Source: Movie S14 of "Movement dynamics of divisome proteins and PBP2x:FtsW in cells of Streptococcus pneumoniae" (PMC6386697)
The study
The authors tag cell division and peptidoglycan (cell wall) synthesis proteins in the ovoid bacterium Streptococcus pneumoniae and film them in living cells to compare whether and how each one moves.

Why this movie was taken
It is one of a set in which several proteins linked to wall synthesis are filmed in the same way. Here the protein is StkP, a Ser/Thr protein kinase that regulates peptidoglycan synthesis, fused to GFP and expressed from its native locus (strain IU9164, from an unencapsulated D39 background). No drug treatment is mentioned. Single panel, greyscale: the signal is taken to be GFP-StkP, with no cell outlines drawn. Imaging is TIRF microscopy, which lights only a slice about 100-150 nm thick; cells in this study were imaged on agarose pads. The printed clock runs from 0 to 180 s; 181 frames imply about 1 s per frame. A white scale bar is shown, but its length is not given in the available text.

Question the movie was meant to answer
Where is GFP-StkP in the cells, and does it move, and if so how, over three minutes?

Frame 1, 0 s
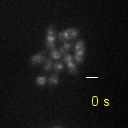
StkP is a kinase with a single membrane-spanning segment: its catalytic domain faces the cytoplasm and its PASTA repeats reach into the wall space, where in other work they interact with peptidoglycan and help bring the kinase to the septum. By phosphorylating division and wall-synthesis regulators, and opposed by the phosphatase PhpP, it helps the ovoid pneumococcus balance septal wall synthesis, which closes the cell, against peripheral synthesis, which elongates it. Both occur near midcell, where treadmilling FtsZ filaments organise the division machinery. In this bacterium, PBP2x:FtsW travels around the septum, driven by wall synthesis rather than by treadmilling. The movie asks whether StkP travels too, diffuses, or stays put.

At the start, a cluster of cells carries GFP-StkP in broad patches over a weaker haze along the cell bodies. The elongated cell or cell pair at the cluster's edge holds several patches along its length, and others show one dominant focus. This fits kinase concentrated at midcell and new division sites, plus a probable dispersed membrane pool, although without outlines the sites are inferred. TIRF samples only the membrane nearest the coverslip, so dim cells need not contain less StkP. One frame cannot reveal movement.

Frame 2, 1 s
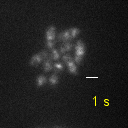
Within one second GFP-StkP redistributes over the membrane of most cells while the cells themselves stay put, so much of the kinase is probably mobile rather than fixed in the division machinery. In the elongated cell at the cluster's edge, several patches give way to one broad patch near mid-length; in its inner neighbour the upper patch fades and signal fills the lower half. These shifts span a sizeable part of a cell length. PBP2x:FtsW moves only tens of nanometres per second, too slow to carry a patch that far, whereas a single-pass membrane protein can diffuse hundreds of nanometres in a second.

The central compact focus keeps its place and brightens, perhaps kinase held at a septum. The picture is also sharper and brighter overall, so a focus change could contribute, and two frames cannot prove diffusion. The earlier reading of each patch as a division site was too firm: several look transient.

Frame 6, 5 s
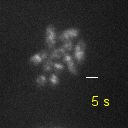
GFP-StkP keeps reshuffling along the membrane with no steady direction, as expected if much of the kinase diffuses and meets the division machinery only briefly. In the inner neighbour of the elongated edge cell, signal fills the lower half, splits into two patches at 3 s, blurs, then peaks in the upper half at 5 s. The cell just above the central focus brightens at 2-3 s and is diffuse by 5 s, while the leftmost cell brightens only at 4-5 s. Because neighbours change out of step, a focus shift across the field cannot be the main cause, which weakens that earlier alternative.

The central focus dims and spreads by 2 s, then partly recovers in place, so the earlier suggestion of stably held septal kinase loses support; exchange at a septum remains possible. Brightening may reflect molecules diffusing around the cell into the TIRF slice, or chance clustering of few molecules. One-second sampling is probably too slow to follow individual paths.

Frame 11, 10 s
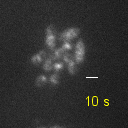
GFP-StkP keeps wandering over the membrane, but a few places now seem to gather it repeatedly, so diffusion may be combined with brief capture at preferred sites. The elongated edge cell keeps its peak at or just below mid-length through 8 s while the strength of the peak varies, then spreads its kinase along the cell by 10 s. Its inner neighbour behaves differently: its peak moves from the upper half to lower down, back up by 8 s, and flattens by 10 s. A reversal like this argues against steady directed transport.

The central focus dims at 9 s and is strong again at 10 s in the same place, which strengthens the case for exchange at a fixed site, probably a septum. A cell farther up, beside the upper edge cell, is diffuse at 5-6 s and holds a compact focus from 7 s, brightest at 10 s. However, these may be short or tilted cells touching the TIRF slice over only a small area, where any kinase would look like a fixed focus.

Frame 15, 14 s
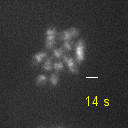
GFP-StkP gathers at spots for only a second or a few, then disperses, so any capture at division sites is brief and the kinase keeps returning to a mobile membrane pool. The central focus fades over 10-12 s and leaves a broader, two-lobed signal by 14 s. The cell just above it forms a compact focus at 11-12 s that is gone at 13 s, and the upper-left cell concentrates its signal at 12 s, then spreads it along its length.

The elongated edge cell does the opposite: its kinase is spread at 11 s, peaks near mid-length from 12 s and builds into a bright, broad patch by 14 s. This could be capture at midcell, but the patch is wider than a clear septal band and chance clustering remains possible. Its inner neighbour's peak still shifts up and back.

The central signal spreading beyond its former focus weakens my small-contact-area explanation, and its fading makes a preferred site there less certain.

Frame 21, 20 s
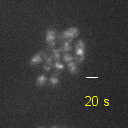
GFP-StkP keeps mixing along the membrane, but two cells now gather it again at the same place, which fits a mobile kinase repeatedly captured and released at a few sites. In the elongated edge cell, the broad patch narrows to a focus near mid-length at 15-16 s, weakens and spreads over 17-19 s, then re-forms at nearly the same position by 20 s. The central focus is compact again from 15 s and stays in place through 20 s while its brightness varies, so my doubt about a preferred site there was premature. Both sites are probably division sites, though no septum is visible.

Elsewhere gatherings remain brief: the leftmost cell's peak at 16 s is gone a second later, and the cell above the central focus concentrates its kinase at 18 s, then fades. The inner neighbour's peak goes to its lower end, back up, and ends as two patches with a dimmer gap, which could mark two cells or just chance.

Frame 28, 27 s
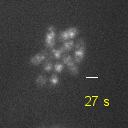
GFP-StkP again disperses and regathers at the two sites picked out earlier, which strengthens the idea of a mobile kinase exchanging at preferred places. In the elongated edge cell, the mid-length focus is lost by 21 s and the kinase spreads along the cell through 24 s. It is then regained near the same level from 25 s, and by 27 s forms a short patch across the cell, as a septum or equatorial zone might. The central focus almost vanishes by 24 s, then returns in place at 26-27 s. Recovery within 2-3 s is too quick for new synthesis, so existing molecules probably refill the site from the membrane pool.

Other gatherings remain out of step: the lower-right cell forms a compact focus only at 27 s, while its neighbour, bright at 20 s, is diffuse. The inner neighbour's two patches merged by 21 s, so the earlier gap was probably chance and gives little evidence for two cells. No steady travel appears.

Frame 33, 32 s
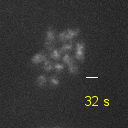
GFP-StkP keeps exchanging with a mobile membrane pool, but its average position is fixed, so the kinase is enriched at particular places even though no single patch lasts. Averaged over the movie so far, the elongated edge cell, the upper-left cell and the leftmost cell each hold a narrow band across the cell near mid-length, about 1.4-1.9 times brighter than the flanks, as expected at a septum or equatorial division zone. The edge cell's cross-cell patch lasts only a second in any one frame, yet its mid-length peak returns to the same level.

The central focus also stays in place, strong at 29-30 s and weaker at 31 s. In the cell above it, the kinase gathers at 29 s, nearly disappears at 30 s and returns nearby by 31 s, and the lower-right cell regains its focus at 29-30 s, though small visible areas could make random gathering look fixed. Away from the bands the mobile pool shows best: the upper-left cell's peak jumps from its lower half at 29 s to the upper half at 30 s. Most cells look dimmer at 32 s, as does the background, so that is not evidence of kinase release.

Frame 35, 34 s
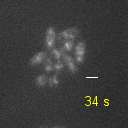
GFP-StkP keeps cycling between a mobile membrane pool and brief gatherings, and some gatherings now form near cell ends, so midcell capture cannot explain every focus. The upper-left cell shifts its signal from the upper half at 32 s to a focus near its lower end at 34 s, with kinase still spread along the body. The elongated edge cell holds its mid-length peak through 33 s, then adds a second focus toward its lower end. These could be random clusters, or division sites of a daughter cell if this is really a pair. The inner neighbour's peak crosses from its upper to its lower half between 33 and 34 s, again too fast for wall-synthesis-driven movement.

The central site loses its short bar at 33 s and partly regains it in place at 34 s, which supports exchange there. Meanwhile the cell beside the upper edge cell condenses its spread kinase into a bright focus near the site it occupied at 7-10 s, so it may be another preferred site.

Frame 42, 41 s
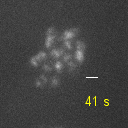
GFP-StkP still mixes freely in the membrane, while two small sites are occupied in most frames, which fits places of steady enrichment crossed by a changing set of molecules. The central site fades at 35 s, refills by 36 s and is occupied in every frame through 41 s, brightest at 39 s. The focus beside the upper edge cell is compact again over 37-40 s and then spreads. Neither run is longer than chance would give from frames in random order, so it does not show that kinase is held there for seconds. What stands out is the fixed location.

Other gatherings stay brief. The cell above the central site makes a sharp focus at 36 s that is lost by 38 s. The elongated edge cell concentrates kinase at mid-length at 39 s, splits it into two patches at 40 s, then merges them just below mid-length. The leftmost cell goes from a mid-cell peak at 39 s to one near its outer end at 41 s. None of this is steady travel like that of PBP2x:FtsW: that would leave a patch almost in place from one second to the next, whereas the pattern of bright and dim spots is almost unrelated between successive frames.

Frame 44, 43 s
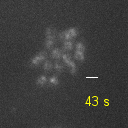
GFP-StkP leaves the central site while neighbouring cells gather it, so even the long occupancy noted there was temporary, as expected if the kinase is captured loosely and exchanges with a mobile membrane pool. The central focus, compact at 41 s, is a dim, broad patch at 42 s and nearly lost at 43 s, while the lower-right cell builds a sharp focus where it gathered kinase before. This opposite timing argues against a shared focus shift, although the generally dimmer upper cells at 43 s could partly be one.

The inner neighbour turns a focus plus a faint lower patch at 42 s into a thin, continuous streak along its length at 43 s. A septal band would lie across the cell, so this is probably kinase spread along the strip of curved membrane nearest the coverslip, or molecules diffusing during the exposure. One frame cannot make it a filament or a track. The elongated edge cell likewise disperses its kinase, and the leftmost cell shifts its end peak inward, then spreads it.

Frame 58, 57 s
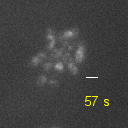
GFP-StkP returns to several earlier sites after leaving them, as expected if a mobile membrane pool passes through places where the kinase is favoured. The central site, nearly empty at 43 s, shows a compact focus at 44 s, then at most weak ones through 55 s, before filling strongly in the same place by 56-57 s. The cell above it does the reverse: after small sharp foci at 44 and 46 s, its kinase peaks at 50-51 s, is still concentrated at 53 s and is dispersed by 55-57 s. The cell beside the upper edge cell holds a focus over 51-54 s, then almost loses it. This out-of-step timing again points to local changes, although chance clustering could account for them.

The inner neighbour's lengthwise streak breaks up at 44 s, re-forms more weakly at 45 s and returns along most of the cell at 51 s. A shape that comes and goes within a second fits mobile kinase along the membrane nearest the coverslip better than a stable filament. By 57 s this cell's kinase is mainly in the lower half. The elongated edge cell keeps returning to a broad mid-length peak, probably its division zone. No steady travel is evident.

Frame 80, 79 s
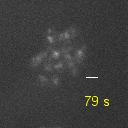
GFP-StkP keeps leaving and refilling the same few sites within single seconds, as expected if a mobile membrane pool flickers over places of steady enrichment, probably division zones. The central site drops from strong to weak between 57 and 58 s, is compact again at 64 and 69 s, and is a short bar at 72 s and, weaker, at 79 s. The cell just outside it gathers kinase at 61, 64 and 68 s with dim states between. The cell above the central site holds sharp foci at 58, 71 and 78-79 s, the last the sharpest in the cluster.

The elongated edge cell shifts much of its kinase into its lower half around 63-66 s, returns to mid-length at 67-69 s, spreads lengthwise at 70 and 72 s, then draws back to mid-length by 75 s. At about 20 nm/s, as for PBP2x:FtsW [PMC12214887], a focus would creep a few hundred nanometres over these 22 s and look almost unchanged from frame to frame. The kinase pattern instead changes almost completely each second.

The whole cluster has by now lost about half its signal in a smooth decline, as photobleaching would produce, so the inner neighbour's faint, full-length signal need not mean kinase loss.

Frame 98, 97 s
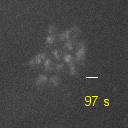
GFP-StkP keeps refilling and leaving the same small sites, each on its own schedule, as expected if a mobile membrane pool flickers over places where the kinase is favoured. The central site holds a compact focus at 82 s, weakens, refills at 87-88 s, is nearly empty at 90-91 s, shows a small focus at 94 s and is faint by 97 s. The cell beside the upper edge cell gathers kinase at its earlier site from 88 s and makes a tight focus at 91 s, but is dim at 92-93 s before the focus returns at 94-95 s. The lower-right cell peaks at 85, 91 and 93 s and most strongly at 95 s, with dim states between. Such one-second gaps make continuous holding unlikely.

The inner neighbour's kinase peaks in its lower half at 84-85 s, forms a strong upper focus at 87 s, splits into several patches by 94 s, and concentrates in its upper half again at 95 and 97 s. The elongated edge cell spreads its kinase lengthwise at 85 s, concentrates it toward its upper end at 86-87 s, then regains a broad mid-length patch. Neither shows steady travel.

The inner neighbour's rebrightening shows that its own faintness at 79 s was partly a passing dip. The cluster's overall decline does not reverse, which still fits photobleaching.

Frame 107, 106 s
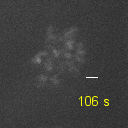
GFP-StkP continues to exchange between a mobile membrane pool and short-lived gatherings. The central site fills at 100 s, is lost by 102 s, regains a short bar at 103 s and fades by 106 s, so any binding there is brief. The cells just above and outside it gather kinase at 103 s and 102 s respectively, then disperse it within about a second.

The inner neighbour spreads the kinase from its upper focus into a lengthwise streak by 100 s, dims, then forms a tight focus at 104 s where it held one at 97 s. This may be another preferred site, though two visits could be chance. The streak's return along the cell again fits membrane near the coverslip better than a filament.

The elongated edge cell holds a mid-length peak over 100-104 s, then breaks it into patches along its length. Such quick visits might let the kinase's PASTA repeats sample wall at several sites, but this movie cannot show kinase activity. The general dimming at 106 s may be partly optical, although the leftmost cell still gathers a focus.

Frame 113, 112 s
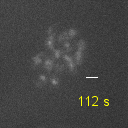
GFP-StkP again runs through cycles of gathering and spreading within seconds, as expected for kinase diffusing in the membrane with brief stops. The elongated edge cell draws it into a broad mid-length patch at 107 s, splits it into two tight foci at 109 s, regains one peak by 111 s, then stretches it into a streak at 112 s. Foci that merge so soon are probably chance clusters rather than two new division zones.

The inner neighbour keeps an upper focus and adds a lower one at 108 s, then spreads its kinase lengthwise and ends with a slightly bent streak. Streaks in both cells at once again suggest mobile kinase along the membrane nearest the coverslip.

The central site refills weakly at 107 s and 109-110 s, then fades, while the lower-right cell builds its sharpest focus at 112 s and its neighbour condenses one too. Because much of the cluster rebrightens, the dimness at 106 s was mostly reversible and does not indicate kinase loss.

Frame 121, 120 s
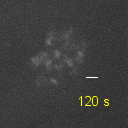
GFP-StkP is again caught and lost at familiar sites within seconds, so these places probably outlast any one visit by the kinase. The lower-right cell keeps its focus through 115 s, nearly empties by 117 s, then regains it in place at 119 s and holds a weaker, short slanted bar at 120 s. Its neighbour gathers kinase at 117 s, just when that site empties, so a shared focus change cannot explain both. The central site refills at 113 s, thins to a bar at 115 s, is lost by 117 s and regains a focus at 119 s. The short bars might be septal zones seen edge-on, but could be just a few molecules.

Both lengthwise streaks break up by 113 s, further evidence against filaments. The elongated edge cell gathers kinase at mid-length by 115 s, splits it into two patches at 117 s, then favours mid-length again by 120 s, without steady travel. Gathering so late suggests the mobile pool is still fluorescent despite general dimming.

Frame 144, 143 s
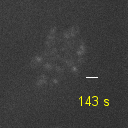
GFP-StkP still looks like a mobile membrane pool with brief local gatherings. The lower pair exchange out of step: the lower-right cell loses its short bar by 124 s while its neighbour gathers a focus, then brightens at 139 s as the neighbour's kinase spreads, so each cell sets its own timing. The central site refills as a short bar at 128 s, is compact again at 139 s and is almost empty by 143 s.

The inner neighbour forms a strong elongated patch at 125 s and a faint lengthwise streak at 132 s, collects its kinase into a bright upper focus at 133 s, then spreads it again by 134-135 s, so the streak does not last from one second to the next. It shows a focus near its lower end at 139 s and a stronger one at 143 s, with other arrangements between them. This could be a favoured site, perhaps a new division zone, but it is not continuously occupied. The elongated edge cell ends with its kinase above mid-length, but passes through a spread and two patches on the way, so this is redistribution, not steady travel.

Most cells are dimmer at 143 s, probably partly from bleaching, so fewer visible molecules may make chance clusters more prominent.

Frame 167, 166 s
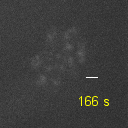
GFP-StkP keeps redistributing through the membrane, but the inner neighbour's lower end draws it back, so that place is probably favoured rather than visited once by chance. Its kinase lies nearer mid-length at 147 s, forms a lengthwise streak at 151 s and briefly regains a lower focus at 154 s. The signal then disperses, until a focus returns to the lower end at 163-165 s, the brightest spot in the cluster at 164 s, and is gone by 166 s. This could be a division zone of a daughter cell. With few unbleached molecules left, though, a single small group of kinase could also make so bright a spot, and even this visit lasts only about three seconds.

The lower pair again keep separate timing: the lower-right cell holds its focus at 147 s while its neighbour is faint, and by 154 s this is reversed. The central site refills at 147 s and 158 s, then fades, while the cell beside the upper edge cell regains its focus at 162 s and keeps a weaker one at 166 s. The elongated edge cell peaks at mid-length at 158 s, in its upper half at 159-160 s and in its lower half at 161 s, then returns near mid-length by 165 s. Such jumps, in both directions, are not steady travel.

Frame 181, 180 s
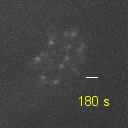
GFP-StkP ends the movie still redistributing, yet its average place has not changed: summed over three minutes, most of the longer cells carry a band of kinase across the cell near mid-length, and the central and lower-right cells a short bar, at the same places early and late. The best overall reading is a kinase diffusing rapidly in the membrane but enriched at division zones, probably through weak or brief binding. Extra membrane at a septum could add to the bands.

The inner neighbour's kinase returns to its lower end at 167 and 173 s, peaks in its upper half at 175-176 s, and alternates between the two through 180 s, too quick for PBP2x:FtsW-like travel. The lower-right cell loses its 168 s focus by 173 s while its neighbour stays bright, then regains it by 180 s. The upper-left cell gathers kinase near its lower end, where it did at 34 s, away from its mid-length band.

Several cells show sharp foci at 180 s although the cluster is no brighter than shortly before. Less than a quarter of the signal remains, so small numbers of molecules probably make foci stand out. No steady directed movement appears in three minutes, but neither binding nor kinase activity is shown directly, and a small slow fraction could be missed.

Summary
StkP is a membrane-spanning kinase that, in other work, binds peptidoglycan through its PASTA repeats, needs GpsB to reach the septum [PMC3983041] and phosphorylates division and wall-synthesis regulators. Here GFP-StkP flickers over the membrane while the cells keep their places, yet stays enriched at fixed zones. From one second to the next the pattern of bright and dim spots is almost completely rearranged (0-1 s, 33-34 s, 133-134 s). Summed over time, however, the elongated edge cell, upper-left cell and leftmost cell hold a narrow band across the cell near mid-length, about 1.3-2 times brighter than its flanks, in the same place throughout. The central site is occupied at 20 s, nearly empty at 43 s, strong at 57 s, weak at 58 s and faint at 106 s, but averages to a short bar that does not shift. Neighbouring cells change out of step, so shared focus changes cannot explain everything. The signal falls smoothly to about half by 80 s and a quarter by the end, probably by bleaching. Enrichment is seen; capture at division zones is my inference.

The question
The movie largely answers it. GFP-StkP lies along the cell bodies, with stationary bands near mid-length that are probably septa or equatorial zones, although no outlines or septal marker confirm this. It does move, but not by steady travel. FtsZ filmed the same way at 1 s per frame keeps its pattern between frames (correlation about 0.86); GFP-StkP does not (about 0.07). Patches carried at the 20 nm/s of PBP2x:FtsW [PMC12214887] would hardly shift in a second, so they cannot dominate this signal. Fast diffusion fits: the mobile parts of many Bacillus subtilis membrane proteins diffuse at roughly 0.3-0.7 µm²/s [PMC6120080], enough to cross about a micrometre in a second. Individual paths, binding times and a small slow fraction remain unresolved.

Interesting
First, the bands stay put although the pattern turns over every second. Many brief stops at a lasting partner, such as GpsB or septal wall, could do this. I am confident of the fixed enrichment, and moderately so of binding, because extra membrane at a septum could contribute. Test with a septal marker, PASTA deletion, loss of GpsB, and an inert single-pass membrane protein with GFP.

Second, the emptying and refilling of single sites may be mostly chance. Bright runs at the small sites were no longer than in frames placed in random order, and the relative flicker grew from about 19% to 34% as the signal fell, roughly as expected for a shrinking number of independent molecules. Confidence is moderate; faster sampling and sparse single-molecule labelling would separate binding from number fluctuations. The sharp foci at 180 s probably have the same origin.

Third, lengthwise streaks appear at 43 and 51 s and, in two cells together, at 112 s, then break up within about a second. They probably trace the membrane nearest the coverslip rather than filaments; confidence is moderate. The inner neighbour's lower end gathers kinase at 143 s, 163-165 s and 167 s, and could be a daughter cell's division zone; confidence is low, and an FtsZ marker would test it.

